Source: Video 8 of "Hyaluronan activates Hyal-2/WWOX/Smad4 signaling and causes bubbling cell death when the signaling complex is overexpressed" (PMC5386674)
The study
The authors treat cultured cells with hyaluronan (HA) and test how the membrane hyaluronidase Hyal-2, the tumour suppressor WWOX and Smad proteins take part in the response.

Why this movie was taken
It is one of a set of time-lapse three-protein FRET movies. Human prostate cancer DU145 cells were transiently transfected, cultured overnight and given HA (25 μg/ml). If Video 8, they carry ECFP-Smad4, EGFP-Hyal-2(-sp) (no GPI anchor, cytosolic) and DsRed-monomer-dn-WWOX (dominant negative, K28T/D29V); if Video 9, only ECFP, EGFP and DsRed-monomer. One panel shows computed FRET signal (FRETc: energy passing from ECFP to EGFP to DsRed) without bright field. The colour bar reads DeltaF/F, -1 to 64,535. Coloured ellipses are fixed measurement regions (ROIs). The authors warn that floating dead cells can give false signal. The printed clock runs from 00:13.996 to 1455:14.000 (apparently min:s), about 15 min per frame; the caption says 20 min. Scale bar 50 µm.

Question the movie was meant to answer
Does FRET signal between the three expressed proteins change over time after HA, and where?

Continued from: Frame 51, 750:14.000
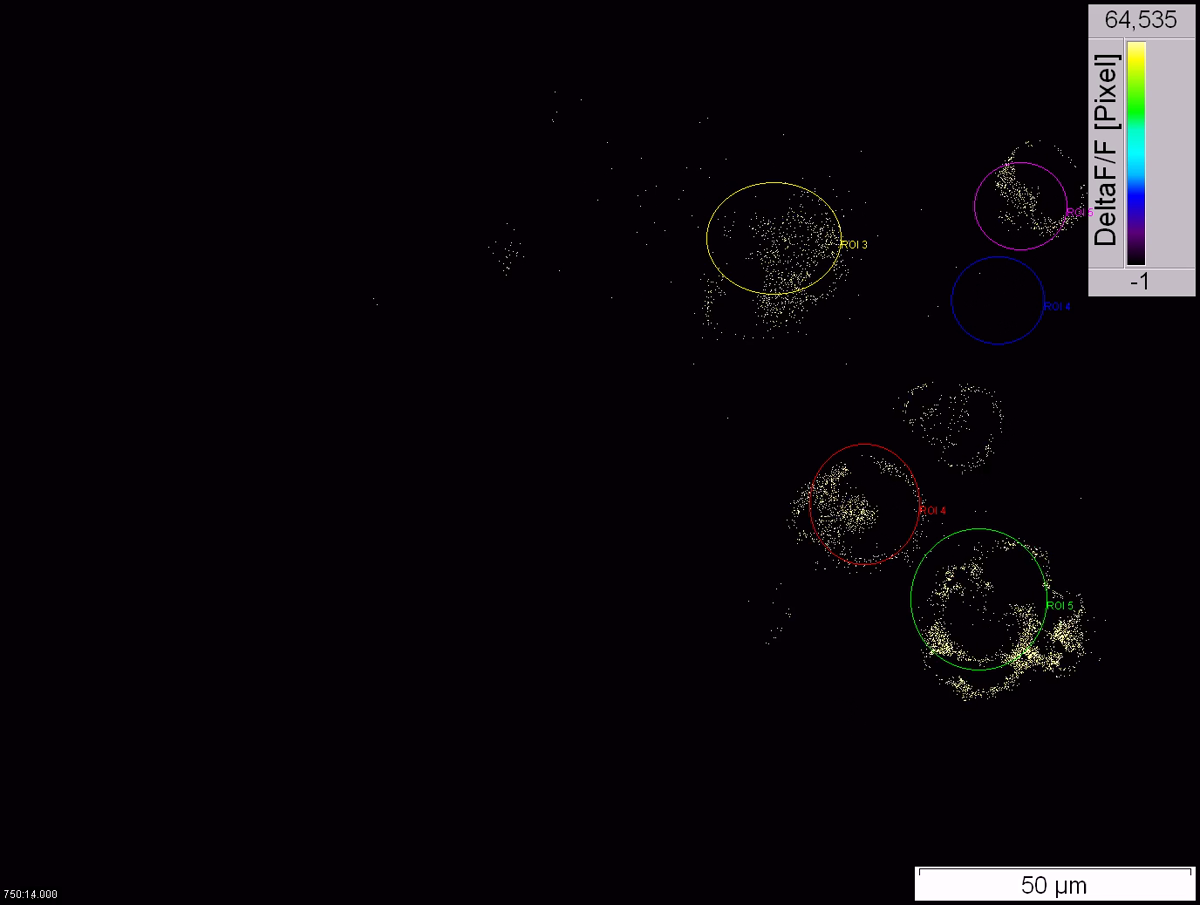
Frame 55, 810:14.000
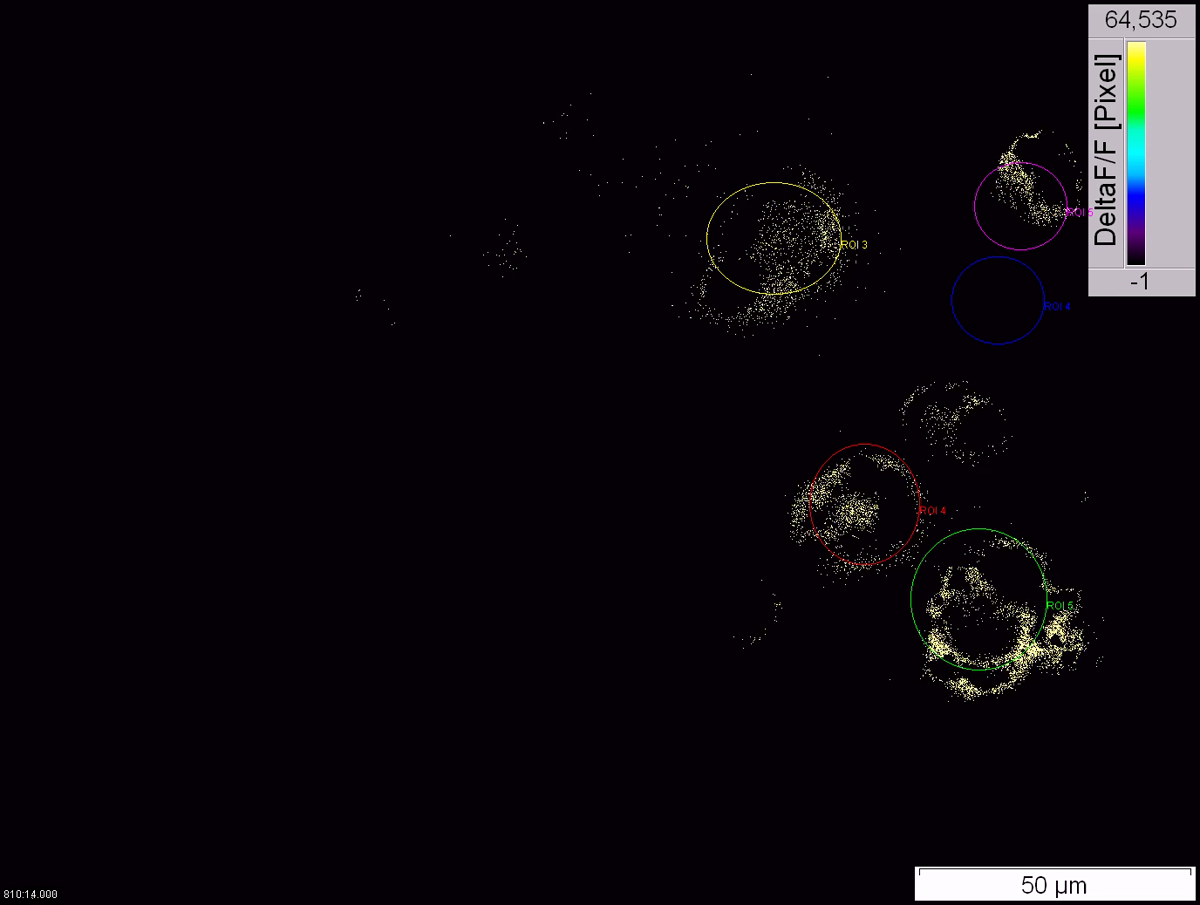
The cells keep the three proteins close, but they rearrange where they meet. FRETc thins across most cells by about 780-795 min and rebounds strongly by 810 min in ROI 3, ROI 4, the upper ROI near the scale and around ROI 5. That is again the shared swing that suggests focus or threshold, so I would not read it as new complex formation.

The rearrangements outlast the dip. In ROI 4, the dense mass separates into a compact body about 7 µm across and a peripheral band, with a signal-poor gap between them. The body could be perinuclear aggregates or crowded protein, and the gap a vacuole or organelle-rich zone. In ROI 3, a lower rim fills in, probably as the cell's margin spreads or shifts.

Around ROI 5, the bands become more continuous, and a partition fills in between two empty areas, an upper one about 10-14 µm across that holds almost no signal and a lower one. These could be a nucleus and a vacuole or bubble, or parts of two overlapping cells. The neighbour's small rim re-forms, so its break-up at 750 min was probably not lasting. A vacuole or bleb remains plausible there, but rounding or dying cells cannot be excluded.

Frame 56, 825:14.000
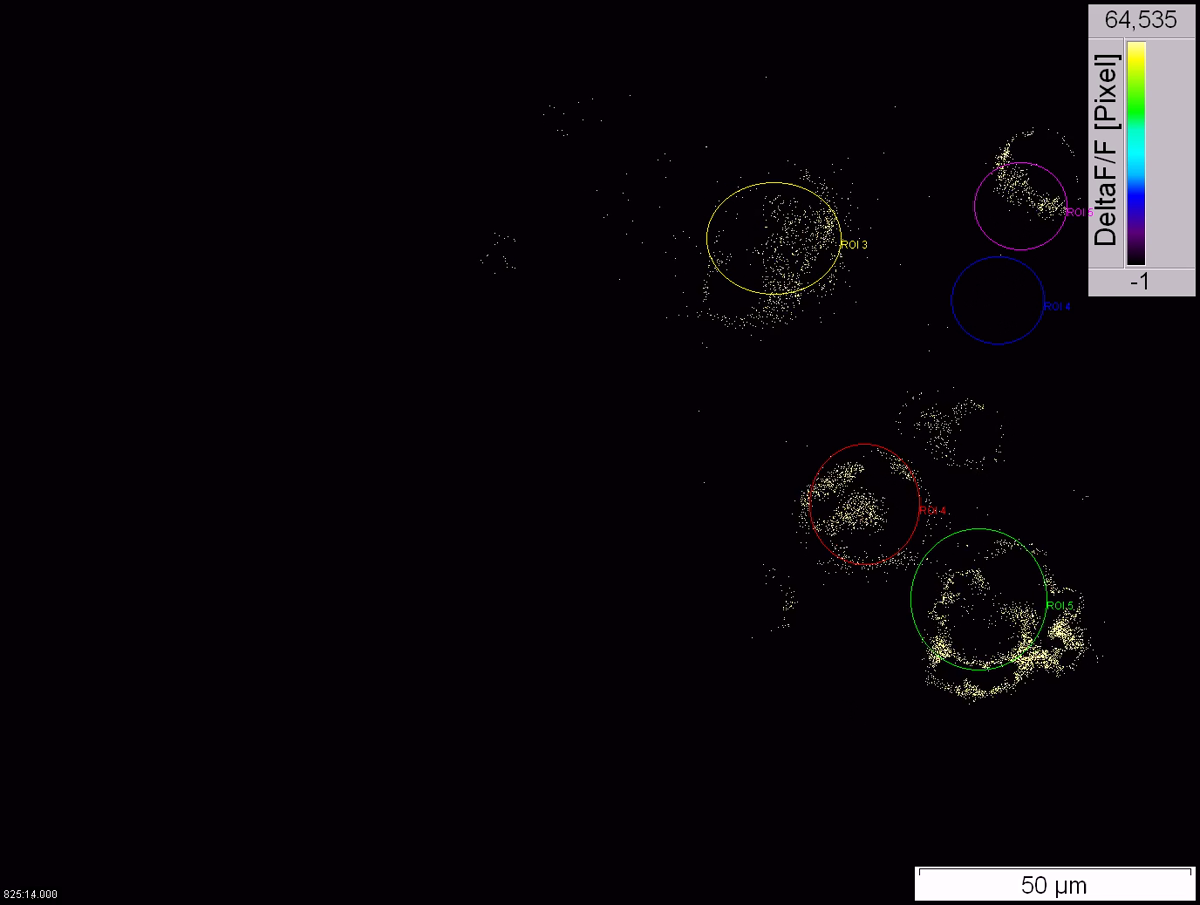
The cells keep the three proteins close in the same main compartments, while FRETc thins modestly in ROI 3, ROI 4, the upper ROI near the scale and around ROI 5. The loss is shared and within earlier flicker, so focus or threshold probably explains more of it than complexes coming apart.

In ROI 4, the compact body, the peripheral band and the gap between them survive the thinning, which supports real organisation inside the cell, such as a perinuclear aggregate separated from cortical cytoplasm. Around ROI 5, the bands still border the large empty area.

The neighbour beside ROI 5 is less stable: its small ring gives way to a dense cluster, while a sparse rim bulges outward around its upper side. A changing protrusion or bleb would fit, as would vacuoles shifting through focus. The small ring has now come and gone repeatedly, so it is weaker evidence for a lasting vacuole than I suggested at 810 min.

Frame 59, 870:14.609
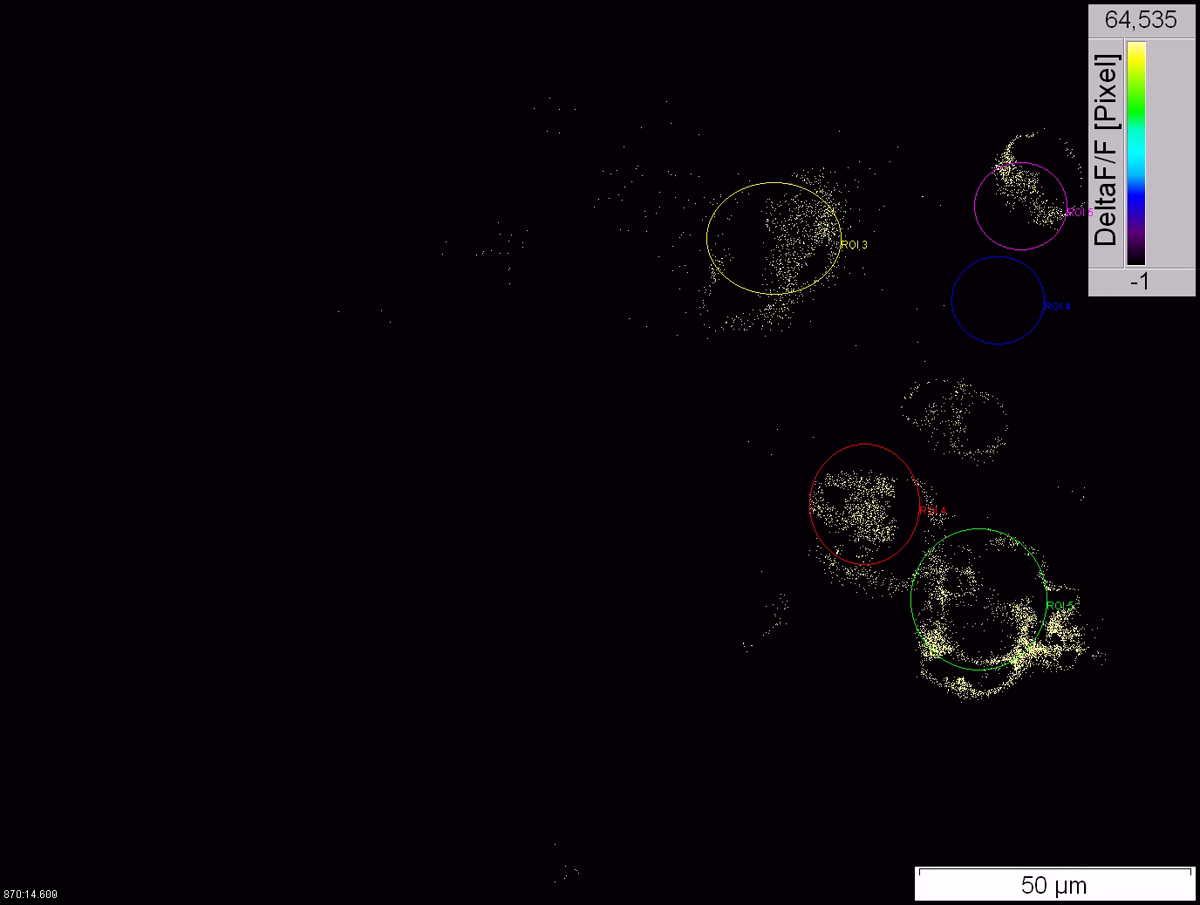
The cells keep the three proteins close in most of the same compartments: FRETc thins in most of them at 840-855 min and rebounds by 870 min, another shared swing that fits focus or threshold better than complexes breaking and re-forming.

The cell in ROI 4 changes more steadily. The compact body and the upper band join along the right, leaving the gap as a pocket open to the left, so they now look like one cytoplasmic mass folded around a vacuole or organelle-rich zone. The rims on the lower and right sides shift about 5 µm toward ROI 5. Nearby cells do not share this shift, so the cell is probably crawling, rotating or changing shape rather than the stage drifting.

Around ROI 5, the partition still divides an upper empty area from a lower one. At 870 min the band facing ROI 4 thickens and extends upward, and a small empty area appears within it, perhaps a vacuole or cytoplasmic fold. Contact with the ROI 4 cell is possible, but needs bright field to confirm.

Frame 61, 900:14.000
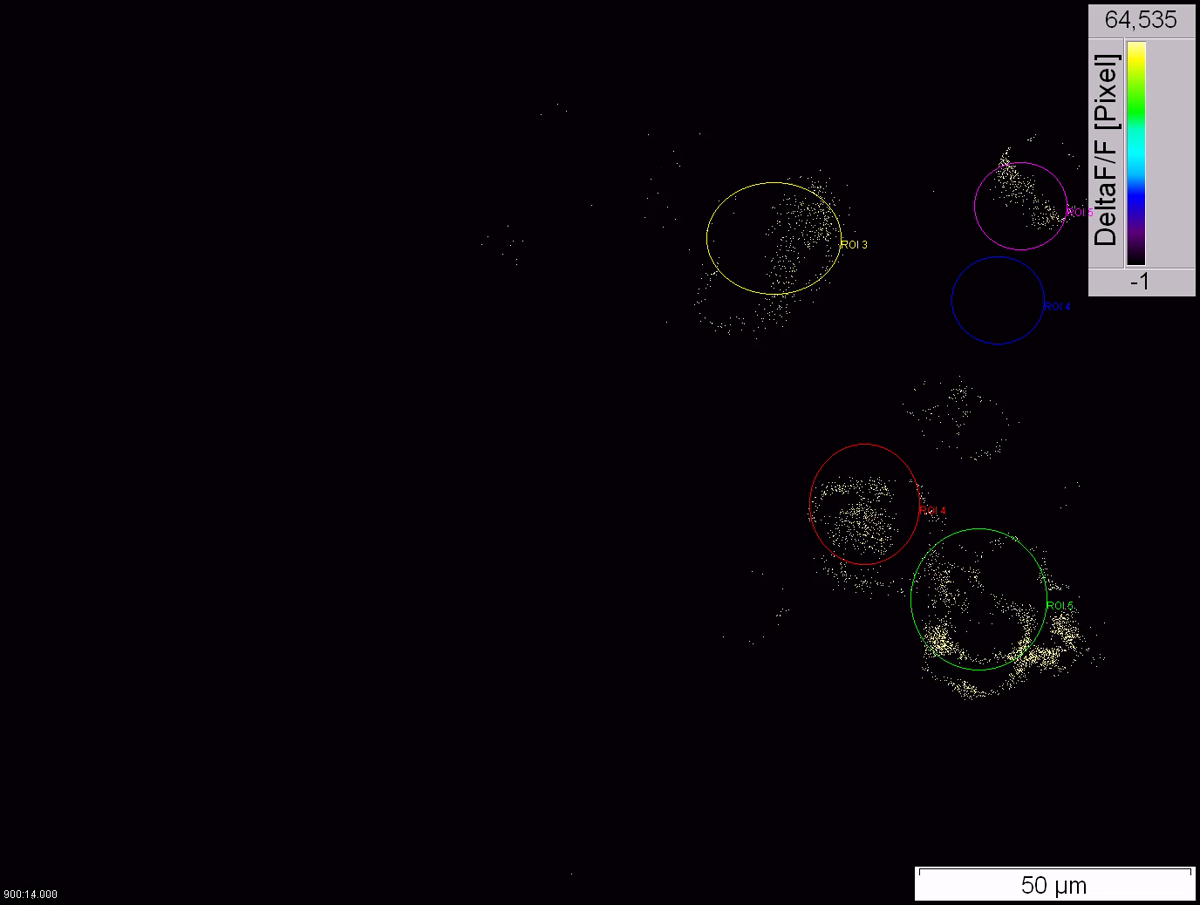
The cells lose three-protein proximity together but keep its layout: FRETc thins by 885 min and again by 900 min in ROI 3, ROI 4, the cell above ROI 5 and the group around ROI 5, with the larger drop at 900 min in the upper ROI near the scale. As before, such a shared fall fits focus or threshold better than complexes coming apart, and two frames cannot show a lasting decline.

In ROI 4, the pocket between the upper band and the body stays open to the left, while their link on the right, solid at 885 min, is sparser at 900 min. The whole cell thins at the same time, so this need not mean that the two regions part. The mass has settled a little lower. The rim toward ROI 5 does not advance further, so contact gains no support.

Around ROI 5, the partition between the two empty areas is densest at 885 min, even as the group as a whole thins, which supports a real layer of cytoplasm there. The small opening in the band facing ROI 4 blurs, and the neighbour's ring again becomes clusters, so neither is a secure structure.

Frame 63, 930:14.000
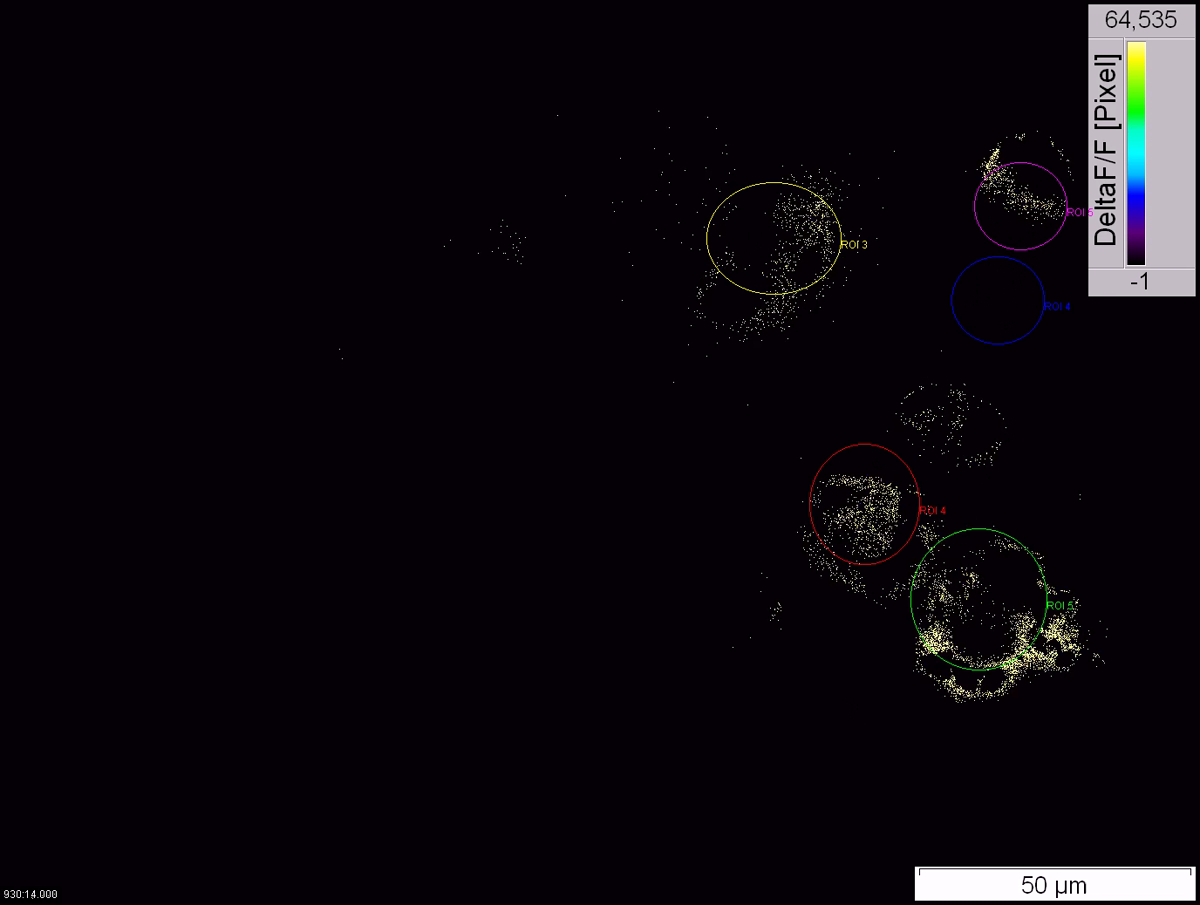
The cells recover the three-protein proximity lost by 900 min, so that fall was another shared dip rather than complexes coming apart. FRETc rises by about 20-50% in every cell by 915 min and gains again by 930 min.

Where the proteins meet shifts cell by cell. In ROI 4, the upper band and the body are again firmly joined along their right side, leaving the pocket open to the left, while the outer rim strengthens at the lower left. This still looks like one cytoplasmic mass folded around a vacuole or organelle-rich zone, in a cell that is turning or changing shape. In the upper ROI near the scale, the band bends, and the sparse arc that has outlined an empty area above it for hours returns with the rebound; that area could be an excluded nucleus or a bleb.

Below ROI 5, the crescent-shaped empty area is more fully enclosed, with a faint partition inside. Vacuoles or blebbing would fit, but dying cells remain possible.

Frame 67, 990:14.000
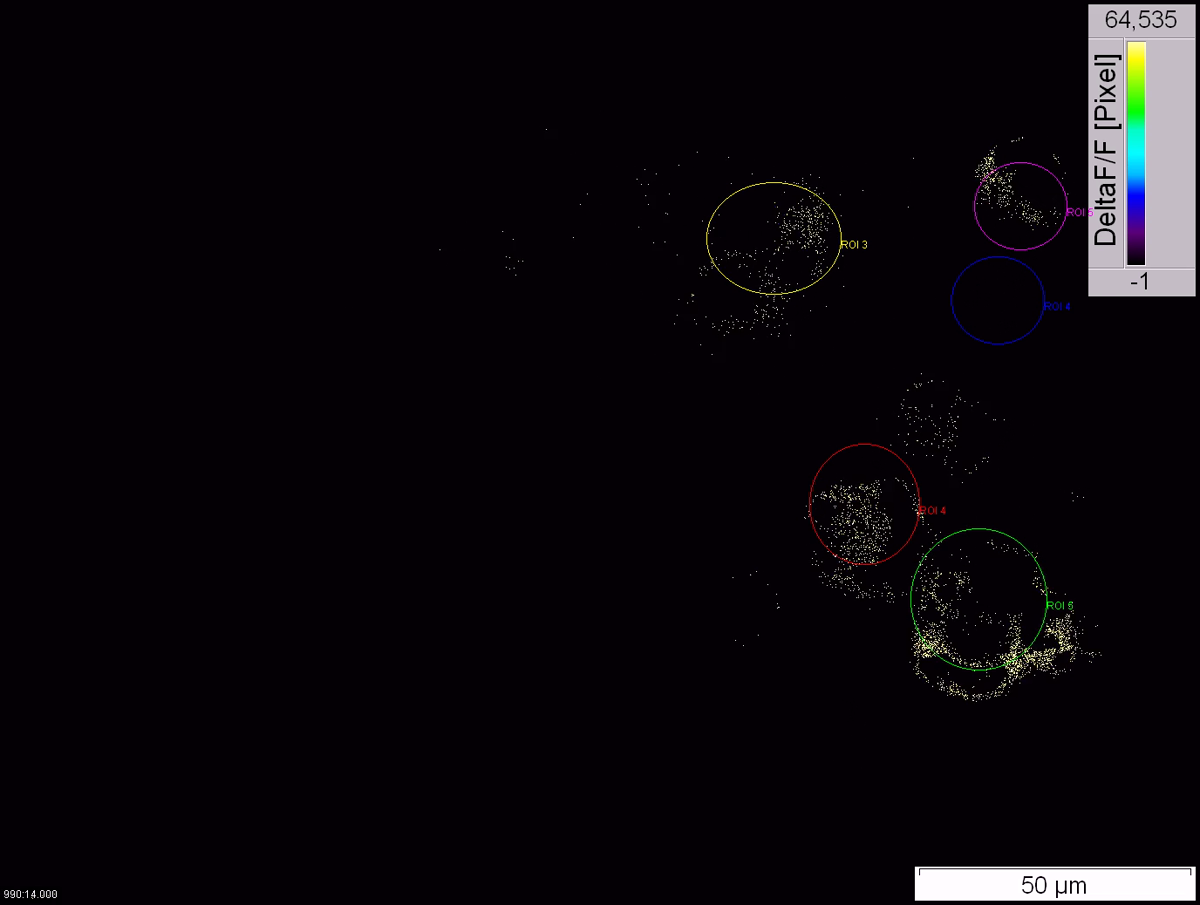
The cells do not gain three-protein proximity over this hour. FRETc swings up by 945 min, down at 960, partly back at 975 and down again at 990, in ROI 3, ROI 4 and around ROI 5 together. Separate cells are unlikely to assemble and dismantle complexes in step that fast, so focus or threshold remains the likelier cause.

Around ROI 5 something lasting happens beneath the flicker. The partition that has divided the upper and lower empty areas for hours is lost between 945 and 960 min and does not return with the rebound at 975 min, so the two spaces now run together. Two vacuoles or bubbles fusing would fit, as would cytoplasm retracting or overlapping cells sliding apart. The crescent below persists, but its own faint partition disappears, so that was not a secure structure. The neighbour's clusters form a hook around a wider opening, probably a moving protrusion or bleb.

The cell in ROI 4 settles a little lower and keeps a signal-poor pocket on its left side through the swings, though the pocket is shallow at 975 min. The right rim now lies along the ROI border, as expected if the cell turns or changes shape. Contact with the ROI 5 group still gains no support.

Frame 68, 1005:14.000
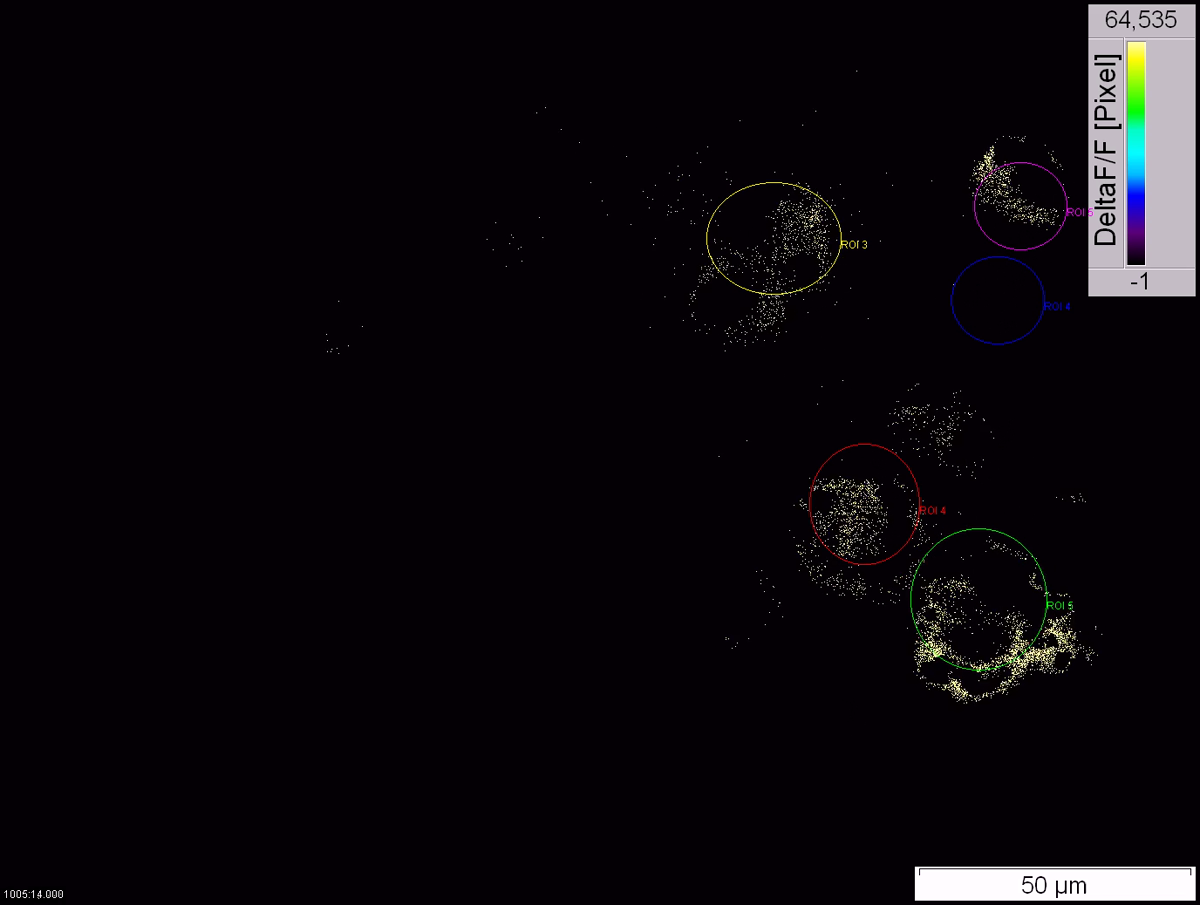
The cells regain the three-protein proximity lost by 990 min: FRETc rises by about 30-80% in every cell, most in ROI 3 and the upper ROI near the scale and by nearly half in ROI 4 and inside ROI 5. This is another shared rebound, so focus or threshold remains likelier than rapid complex assembly.

The recovered signal shows the layout more clearly. Inside ROI 5, only sparse points lie where the partition used to be, far fewer than before 960 min, and similar points now scatter through the lower empty area. The two spaces therefore remain joined, and a little cytoplasm or diffuse protein may be spreading into them. The crescent below persists, with a dense cluster on its outer rim. Small openings about 3 µm wide return in the band facing ROI 4 and in the neighbour; vacuoles passing through focus would fit, but neither opening has been stable.

Below ROI 3, proximity still outlines an empty area about 10 µm across, enclosed since about 780-810 min and possibly an excluded nucleus or a bleb. ROI 4's lower left rim sits slightly farther out, perhaps as its cell spreads.

